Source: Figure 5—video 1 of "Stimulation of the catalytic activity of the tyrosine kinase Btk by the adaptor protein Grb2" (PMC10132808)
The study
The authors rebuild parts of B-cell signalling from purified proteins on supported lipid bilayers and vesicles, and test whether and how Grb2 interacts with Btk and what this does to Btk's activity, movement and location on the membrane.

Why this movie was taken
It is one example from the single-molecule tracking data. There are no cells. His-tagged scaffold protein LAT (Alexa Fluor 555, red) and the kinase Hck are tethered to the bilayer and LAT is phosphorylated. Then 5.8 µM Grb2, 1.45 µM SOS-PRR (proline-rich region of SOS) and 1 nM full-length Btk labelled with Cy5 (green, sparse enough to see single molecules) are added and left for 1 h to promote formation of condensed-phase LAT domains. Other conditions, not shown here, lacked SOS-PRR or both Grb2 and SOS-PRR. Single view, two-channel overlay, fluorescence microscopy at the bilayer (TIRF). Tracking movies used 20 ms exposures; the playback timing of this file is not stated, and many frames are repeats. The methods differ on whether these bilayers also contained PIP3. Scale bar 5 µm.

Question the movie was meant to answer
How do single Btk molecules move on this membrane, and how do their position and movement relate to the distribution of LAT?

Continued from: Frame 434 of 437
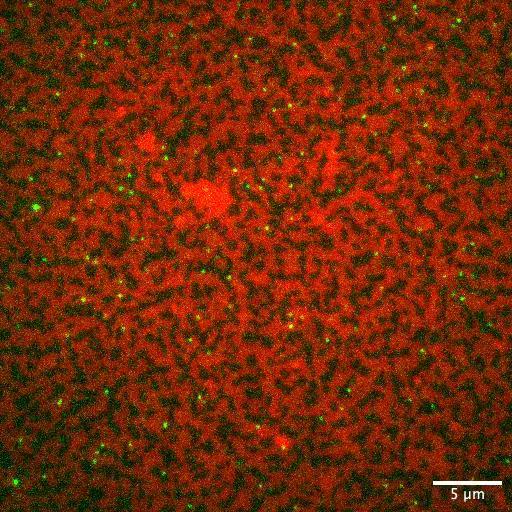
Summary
On this membrane, phosphorylated LAT, Grb2 and SOS-PRR formed a connected LAT-dense network with LAT-poor gaps, present from frame 1. In other work, such networks arise from multivalent SH2 and SH3 crosslinks [PMC6624021]. Btk was probably recruited by Grb2's SH3 domain binding its proline-rich motif, an interaction reported in B cells [PMC4263166], perhaps also by PIP3; the movie cannot separate these routes. From frame 5, Btk showed a retained population and a population that moved, paused or turned over.

Btk vanished abruptly from the small LAT patch just after frame 112 and was not seen there again, while two neighbours persisted. Between the patches, in LAT-poor membrane, one Btk stayed fixed while a partner moved around it; its wider range by frame 344 replaced a tight pocket with several binding sites. In the large patch, one central site was occupied on and off in about two thirds of the images, from the first to the last, and the left edge was steadily occupied around frames 335–374. The LAT layer is one repeated picture, so the movie does not record LAT dynamics; that Btk motion keeps matching this map to the end suggests the network stayed put. Only about 102 distinct Btk images exist, and true durations are unknown.

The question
This movie answers much of it. Btk mobility is heterogeneous and strongly tied to LAT. Of the tracks long enough to classify, those with typical steps above 0.1 µm lay on the LAT-richer half of the membrane in only about 6% of cases (about half when the LAT map was displaced by a micrometre or so), whereas nearly immobile Btk lay there in about two thirds. Steps above 0.2 µm made up about 2% of steps on richer LAT and about a quarter on poorer LAT. Mobile Btk therefore explores the gaps, over roughly a micrometre, and Btk on dense LAT is held almost still. Exceptions exist: some Btk, such as the companion between the patches, is fixed in LAT-poor membrane, and the probable cluster sits at intermediate LAT throughout. Diffusion rates, binding lifetimes and the role of Grb2 need known timing and the conditions not shown. Fast Btk may also blur and escape detection.

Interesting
1. Mobile Btk is almost confined to the gaps. Dense LAT could exclude freely moving Btk, or capture and stop any Btk that enters, so that it is then counted as retained. Confidence: high in the association, low in the cause. Faster tracking of molecules crossing a condensate edge, and Btk lacking its proline-rich region, would separate these.

2. Btk repeatedly occupies the same sites. Between the patches, in the large patch and at three neighbouring sites on dense LAT, spots fade and return in place (frames 404–434 show sites alternating without any hop). This could mean local traps, such as Grb2-rich clusters or bilayer defects, but Cy5 blinking is equally possible. Confidence: high in recurrence, low in cause. Two-colour Btk would test it.

3. Btk spots turn over without net loss, at about 120–150 visible spots throughout. Exchange with solution could replace bleached or released molecules, keeping Btk responsive on a stable scaffold. Confidence: moderate for turnover, low for exchange. Washing out labelled Btk, or adding excess unlabelled Btk, while varying laser power would separate unbinding from bleaching.

